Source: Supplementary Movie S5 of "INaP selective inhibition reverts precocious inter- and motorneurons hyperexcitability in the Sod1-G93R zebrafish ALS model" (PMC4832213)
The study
The authors use stable transgenic zebrafish that over-express either wild-type Sod1 or the ALS-linked G93R mutant Sod1, with non-transgenic siblings as controls, and examine motor behaviour, motor nerves, muscle and spinal neuron activity from embryo to adult.

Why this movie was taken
It is one of three movies (S3 to S5) of the touch test at 48 hours post-fertilization. One embryo is mounted dorsal side up in low-melting-point agarose; the agarose behind the yolk ball is removed so the trunk and tail are free. The trunk is touched above the yolk ball with the tip of a microloader (presumably the transparent tool at the right). It is plain stereomicroscope video at room temperature, single view, no fluorescent marker; recording was at 45 frames per second, but playback speed is not stated. No scale bar or clock is seen. The genotype is not labelled; from the file order it is probably the G93R mutant, but this is unsure.

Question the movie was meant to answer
How does the embryo respond to touch, how far does the tail bend, and how long does the response last?

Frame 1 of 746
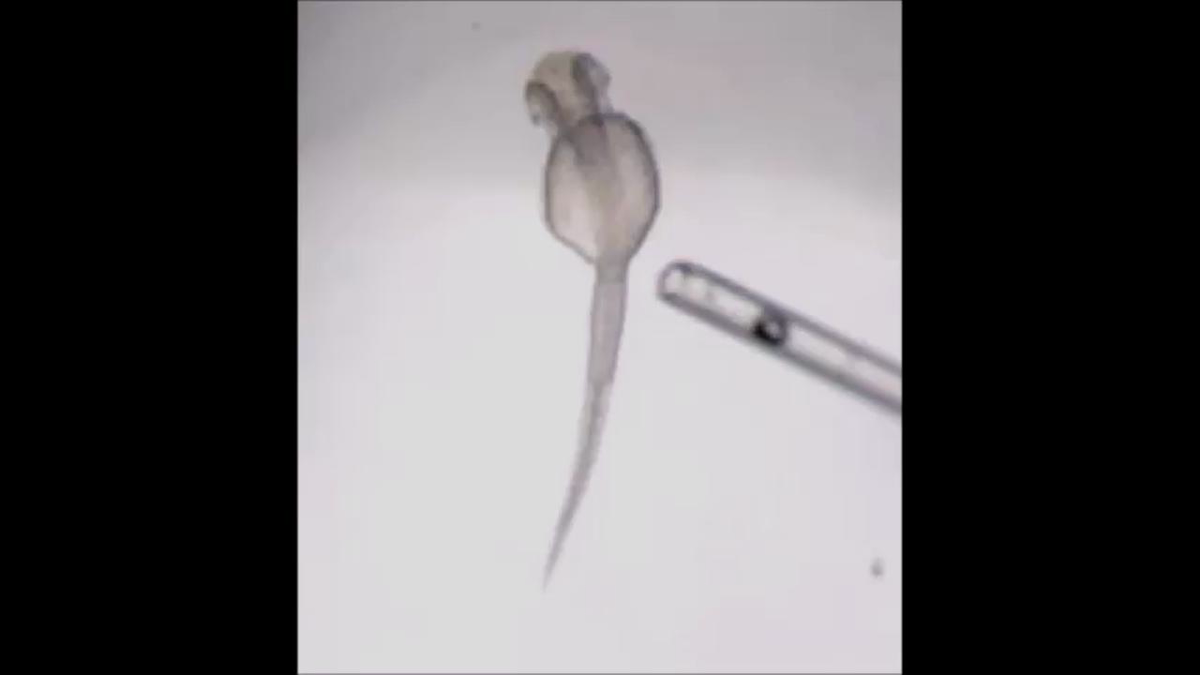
The embryo's escape circuit appears to be at rest, waiting for a touch. At 48 hours the trunk and tail are a column of segmental muscle around the notochord. In zebrafish of this age, Rohon-Beard sensory neurons, whose endings lie in the skin, detect trunk touch and excite spinal interneurons and hindbrain reticulospinal cells, including the Mauthner cell. These drive motor neurons on one side, while glycinergic commissural neurons silence the other, so one flank shortens and the body bends, usually away from the stimulus. Spinal rhythm circuits then alternate the sides to produce swimming. Acetylcholine released at neuromuscular junctions turns each motor burst into contraction.

The test probes this whole chain. If mutant Sod1 disturbs motor neurons, their synapses or muscle, bends could be shallower or end sooner; bending alone cannot say which link fails, and this embryo's genotype is uncertain.

Here the head and yolk are held by agarose, and the free trunk and tail extend almost straight, curving gently away from the tool toward the tip. The tool sits beside the trunk just behind the yolk, with a visible gap, so the curve is probably resting posture rather than a response, though one frame cannot exclude slow spontaneous movement.

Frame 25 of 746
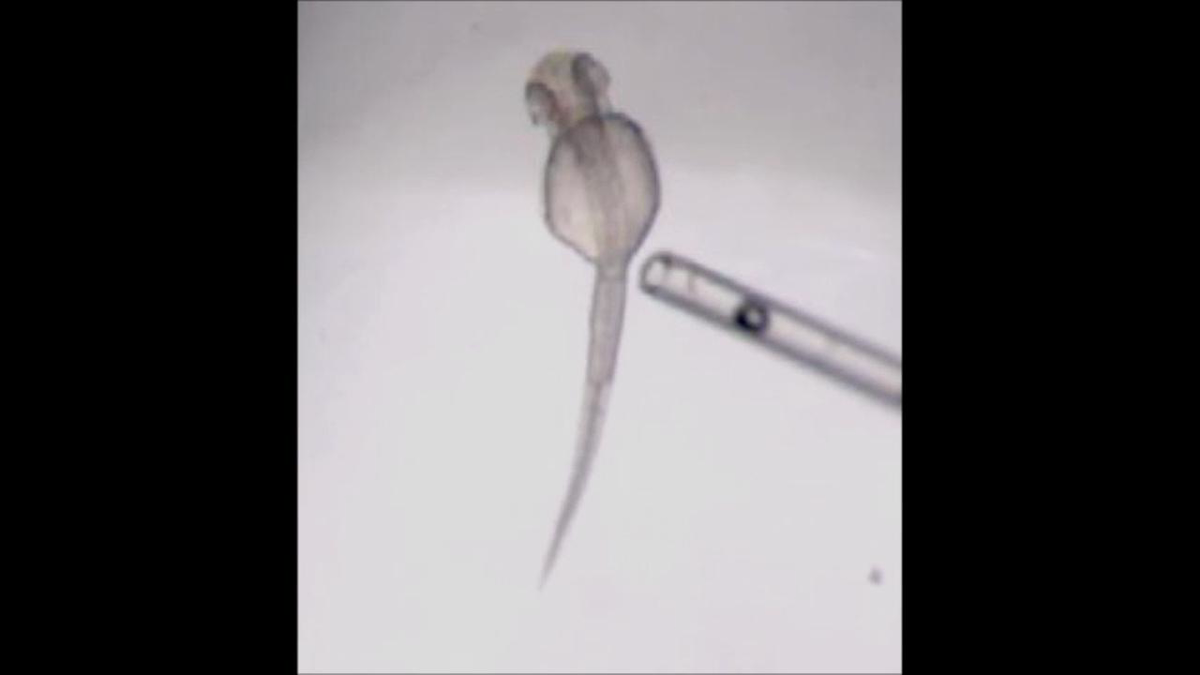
The embryo receives a first touch, but its escape circuit produces no visible bend. The tool presses the flank just behind the yolk around frames 13 to 17, and the trunk and tail swing away together, about 10 degrees at the tail, as a nearly straight lever pivoting at the held yolk. An active escape would curl one flank into a deep C, so this displacement is probably passive. Once the tool withdraws, the body springs back, about half way by frame 21 with the tail end trailing slightly, as expected from notochord stiffness and water drag. By frame 25 the original gentle curve is back, which supports reading it as resting posture, and the tool is approaching again.

The push may not have excited enough Rohon-Beard endings to bring the escape neurons to threshold, or transmission may have failed further along, at spinal synapses, neuromuscular junctions or muscle. A very brief twitch between the sampled frames cannot be excluded. One missed response is not evidence of a mutant defect.

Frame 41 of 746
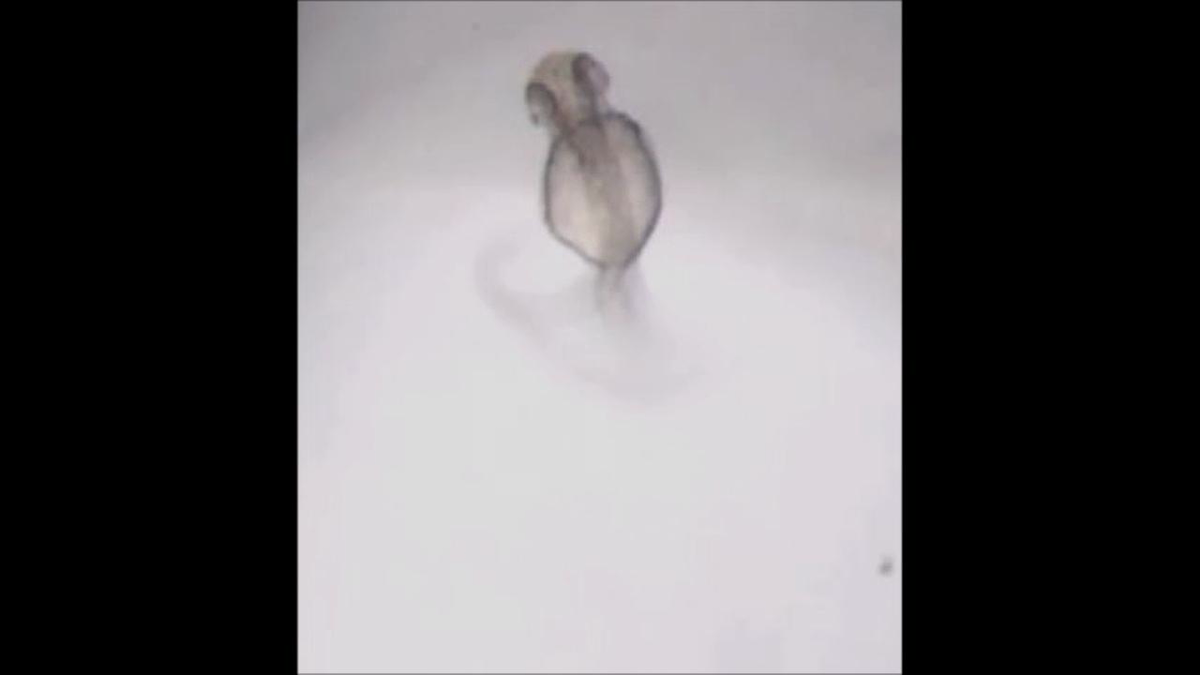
The escape circuit has now fired, and the embryo's first visible strong bend points toward the tool, followed at once by bends to alternate sides. The second touch lands behind the yolk by about frame 28, and at frame 33 the trunk and tail are still a nearly straight lever, pushed about 12 degrees aside. At frame 35 the body hooks beneath the tool, against the push, so muscle on the touched flank is probably contracting. By frame 37 the tail has swung past a right angle to the untouched side, its tip trailing outward against water drag. At frame 39 it curls toward the withdrawing tool, and at frame 41 it blurs into a loop over the untouched side, so motor neurons on the two flanks are probably firing in turn.

In other work, touching larvae with a needle always evoked a first bend away, while exciting a single Rohon-Beard neuron usually evoked one toward the stimulus [PMC4904276]. The bend at frame 35 may therefore be a counter-bend after a brief bend away that was not sampled, or weak or far-side skin input may have set the direction.

The touch-to-muscle pathway works, making a subthreshold first push more likely than a fixed block. This does not show that the response's strength or duration is normal.

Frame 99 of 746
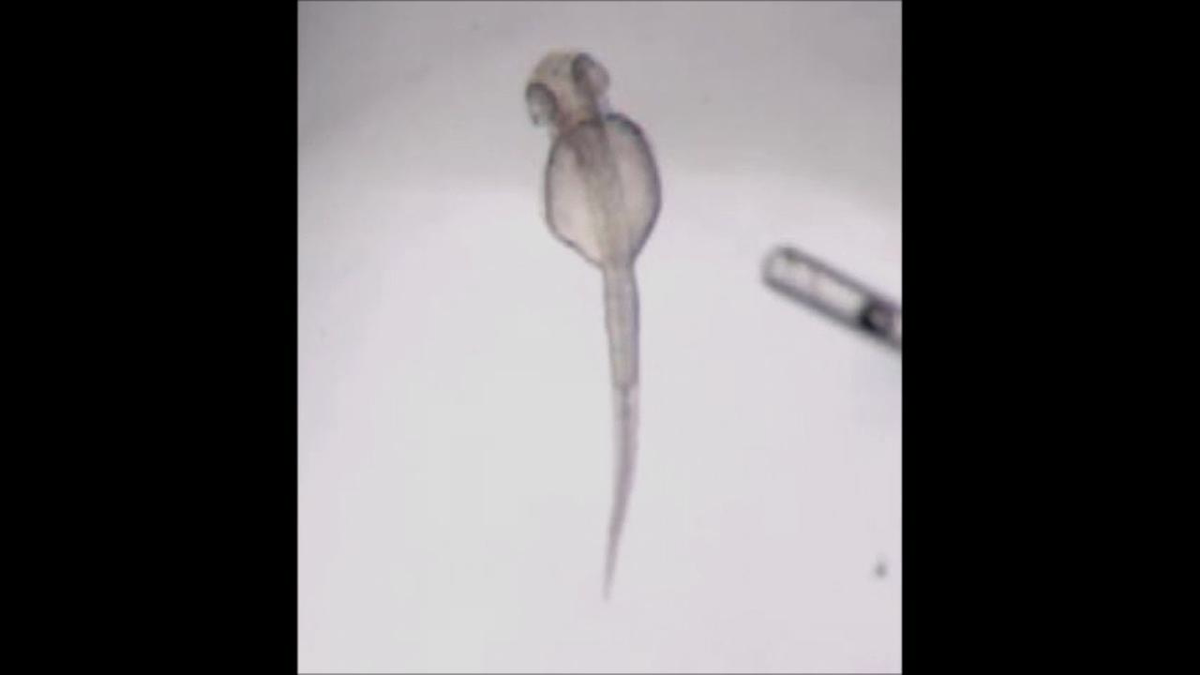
The embryo's swim alternates, weakens and ends, and the body returns to rest. The tail curves toward the touched flank at frames 45 to 47, away at 49, and toward it again at 51 to 53. Muscle on both flanks is therefore probably taking turns, with commissural inhibition likely keeping the sides out of phase. These bends are shallower than those at frames 35 to 39 and lie mostly in the tail, so motor bursts are probably already weakening.

By frame 59 the curl is nearly gone, but the almost straight trunk and tail still lean toward the touched side, the side of the last visible stroke. The lean then halves about every six frames and settles by about frames 80 to 89, leaving the tail roughly 11 degrees nearer the tool side than before the touch. No further strokes appear, so rhythmic motor drive has probably faded while the notochord's stiffness recentres the body. This return is slower than the spring-back after the first push, perhaps because tension lingers in the muscle that contracted last.

The vigorous phase lasted roughly 22 to 26 frames. Without a control or known playback speed, that cannot be called shortened. At frame 99 the tool is back but not touching, and the circuit appears quiet.

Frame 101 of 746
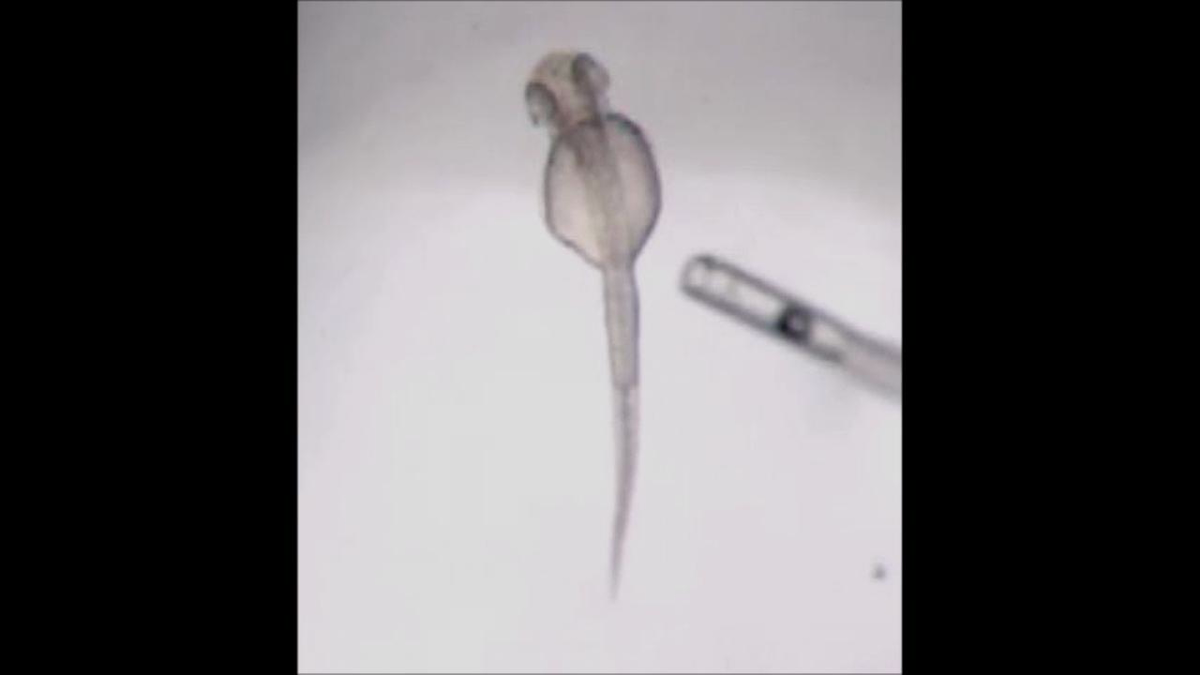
The embryo's escape circuit stays quiet as the tool closes on the trunk again without touching it. The trunk holds its resting line and the gentle tail curve persists; only the tail tip shifts slightly toward the tool side. With no bend building along the body, this is more likely passive sway in disturbed water than a muscle stroke, though a weak residual contraction cannot be excluded.

The absence of a response to the approach fits a reflex triggered by skin contact. In zebrafish at this age, vision does not yet drive escape behaviour and the lateral line is still immature, so Rohon-Beard and trigeminal endings are the main routes for touch. The next contact will begin from a nearly still body, but whether the spinal network has fully recovered from the previous swim cannot be judged from posture alone.

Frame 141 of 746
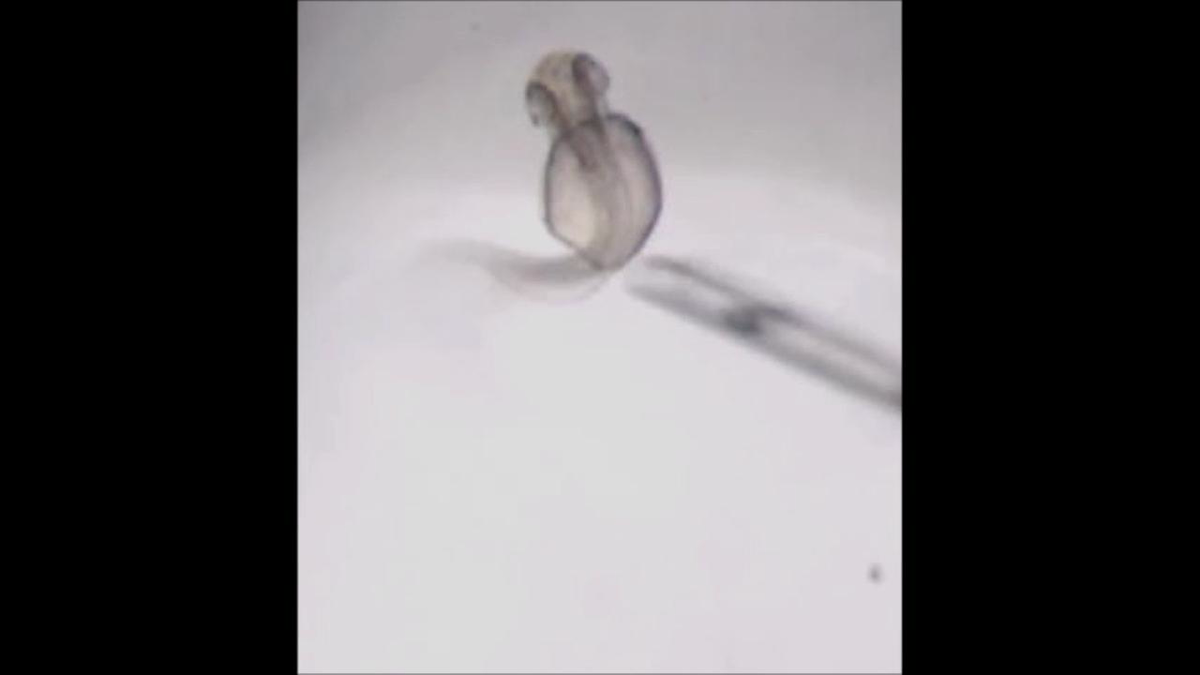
The escape circuit fires again, and the embryo again bends first, as far as can be seen, toward the tool and then away from it. The tool overlaps the trunk base around frames 108 to 115 without visibly displacing it, and no bend follows, so it either lay above the body or touched too lightly to recruit enough Rohon-Beard endings. At frames 129 to 135 it does push the trunk, and the tail swings about 15 degrees aside as a nearly straight, passive lever.

At frame 137 the body hooks beneath the tool, against the push, so muscle on the touched flank is probably contracting. At frame 139 the tail is lost in blur, and by frame 141 it lies roughly at a right angle on the untouched side, with the trunk over the yolk bowed as well. The opposite flank has therefore probably had its turn within four frames. As at frame 35, a brief bend away before the first visible one cannot be excluded.

The spinal network, motor synapses and muscle have recovered enough to repeat large bends on both sides. Both responses followed firm displacement, consistent with a touch threshold, but blur hides the exact peak angle.

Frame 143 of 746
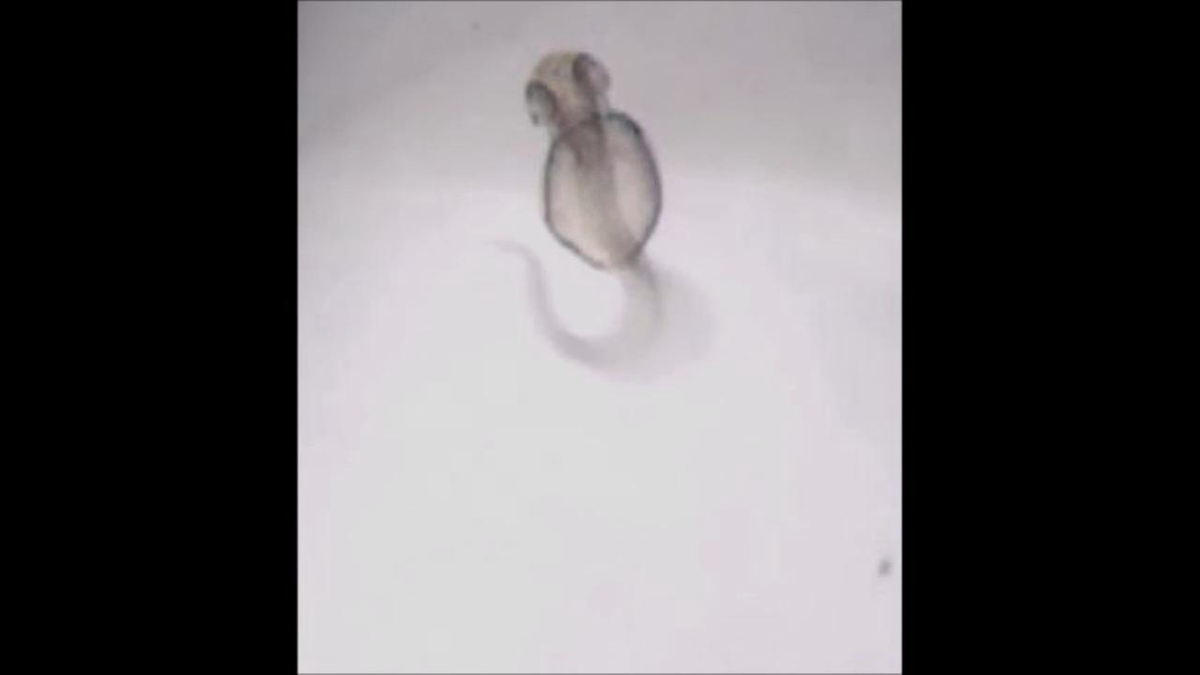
The embryo's escape has become alternating swimming, and the body is reversing again. In two frames the rear trunk has swung from about a right angle on the untouched side back across the midline, with its blur reaching well onto the touched side. The farther tail still curls toward the untouched side, its tip trailing. The tool has left, so it is not pushing this movement. After the swing from the tool side at frame 137 to the untouched side at 141, this is at least the second reversal.

The trunk over the yolk has also lost its bow. The front of the body therefore seems to be reversing before the rear, as expected if motor neurons on the touched side now fire from head to tail while commissural inhibition quiets the opposite flank. Elastic recoil of the notochord and water drag on the tail could add to this shape.

Zebrafish tail beats run at about 20 to 80 cycles per second and travel from head to tail [PMC8492062], so a stroke may fall between frames.

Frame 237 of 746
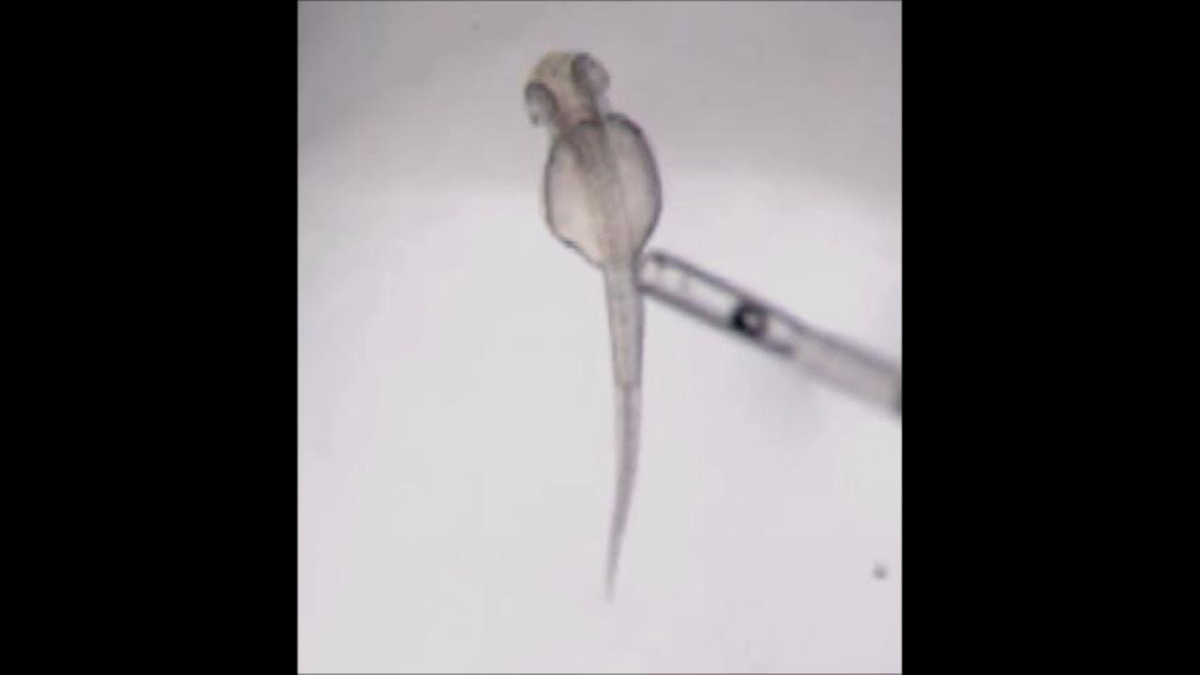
The embryo's second swim deepens, alternates, then stops, and the spinal circuit returns to rest. At frame 145 the tail curls into a nearly closed loop on the untouched side, well after the tool has left, so muscle is probably contracting strongly along most of that flank. The tail is then on the touched side at frame 149, the untouched side at 151, the touched side at 157, the untouched side at 159 and the touched side at 163. Elastic recoil could not carry it so far each way, so motor neurons have probably driven alternating bursts; the number of strokes is a minimum, because some may fall between frames.

The strokes become shallower as the swim goes on. By frames 165 to 167 the body is nearly straight and sharp, leaning toward the touched side, and by frames 190 to 206 it has eased back. The first swim ended with the same lean, and both had their last visible stroke on that side, so tension may linger in the muscle that contracted last. Vigorous movement lasted about 28 frames, close to the first response, with no clear sign of fatigue.

At frame 237 the tool meets the trunk behind the yolk, but the tail hardly moves and no active bend has begun.

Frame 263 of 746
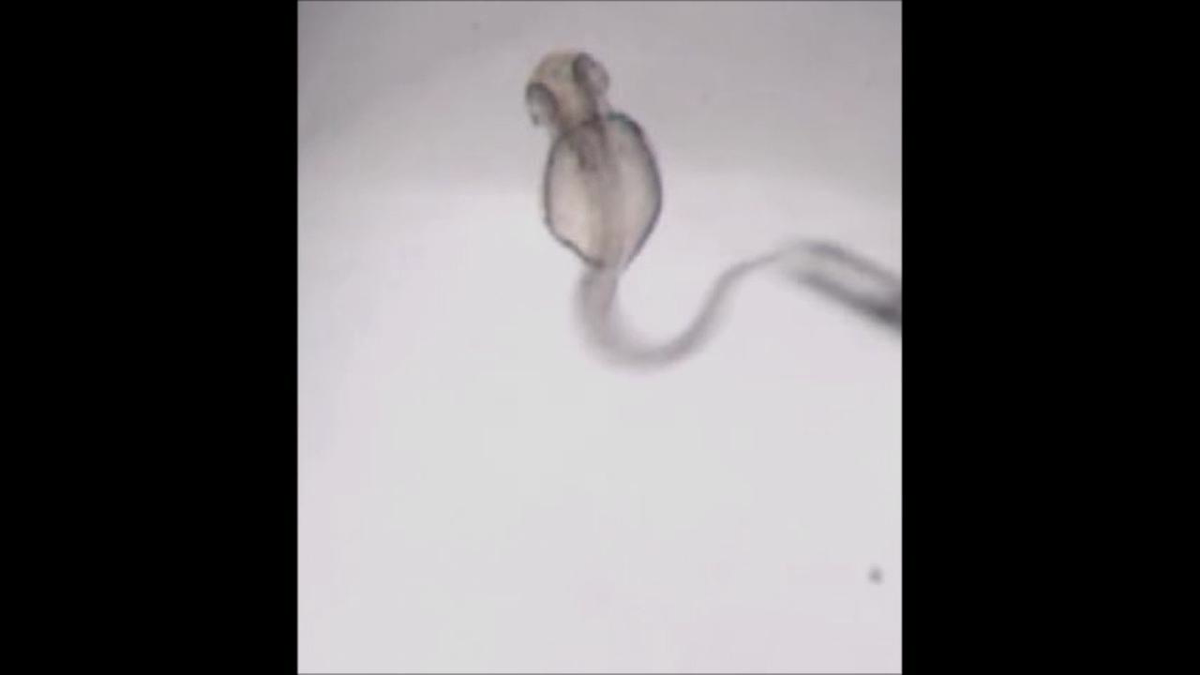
The escape circuit fires a third time, and the embryo's first visible strong bend is again toward the tool. At frames 239 to 246 the tool overlaps the trunk base, shifting the tail only about 2 degrees, and no bend follows, again consistent with a touch threshold. By frames 253 to 257 a firmer contact pushes and apparently rolls the trunk, swinging the tail about 12 degrees aside. At frame 259 the body is deeply curled toward the tool, against the push, so muscle on that flank is probably contracting.

All three responses now share this order. An initial bend away may fall between frames each time, making this the counter-bend. Alternatively, the tool, lying across the trunk, may excite Rohon-Beard endings on the far side.

At frame 261 the tail is lost in blur, so an unseen stroke to the other side is possible. At frame 263 the tool has withdrawn and the tail is on the tool side with its far part curved back into an S, the tip reaching the tool. Head-to-tail motor activation plus water drag on the tip could produce this. A large bend is still available on the third response, giving no clear sign of fatigue.

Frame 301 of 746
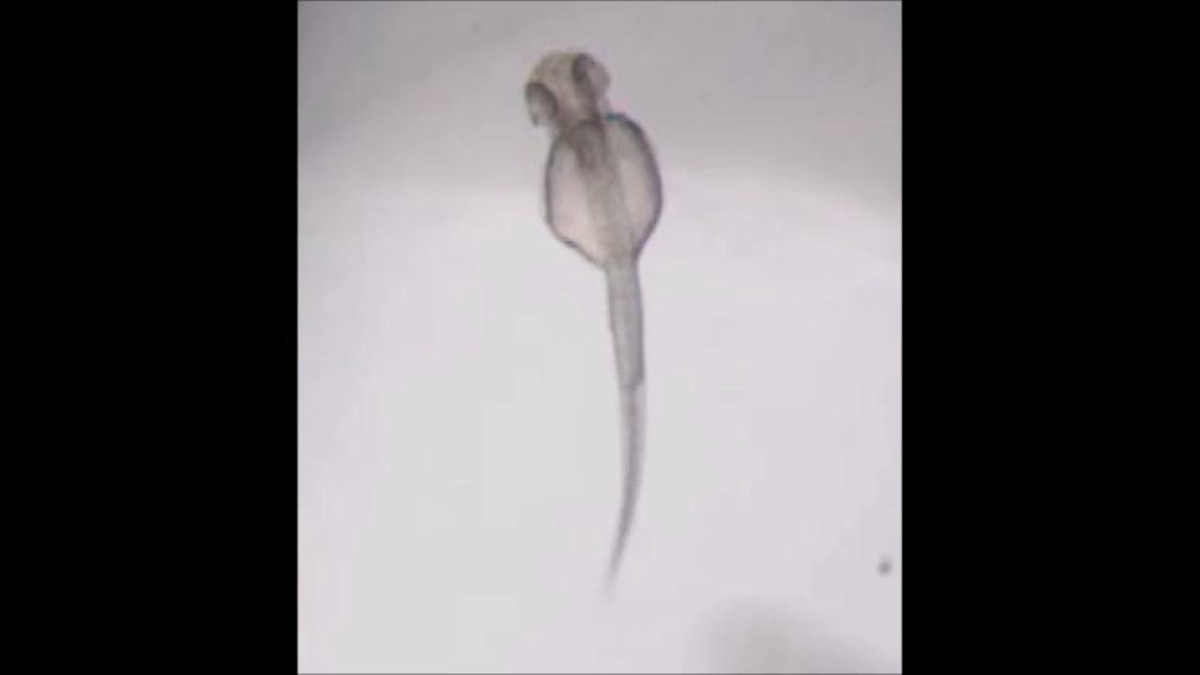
The embryo continues its third escape with a nearly closed loop, swims, and then comes to rest. At frame 265 the tail lies at about a right angle on the tool side, and by frame 267 it has reversed into a loop on the opposite side, as deep as the one in the second escape. Muscle there is probably contracting strongly along most of the trunk. The tail reached the withdrawing tool at frame 263, so an extra touch may have boosted this bend, but the loop at frame 145 formed with the tool already away, so ordinary alternation is enough to explain it.

Later strokes are shallower and mostly in the tail: it curves toward the tool side at frames 281 to 285, to the other side at 287 to 289, and back at 291 to 297, while the trunk base bends little. This fits spinal rhythm circuits taking over from the escape command.

At frame 299 the trunk leans toward the touched side with the tail end hooked the other way, yet at frame 301 the body is already sharp and close to rest. Earlier swims took many frames to recentre, so images may be missing here. Vigorous movement lasted at least 40 frames, giving no sign of fatigue across the three responses.

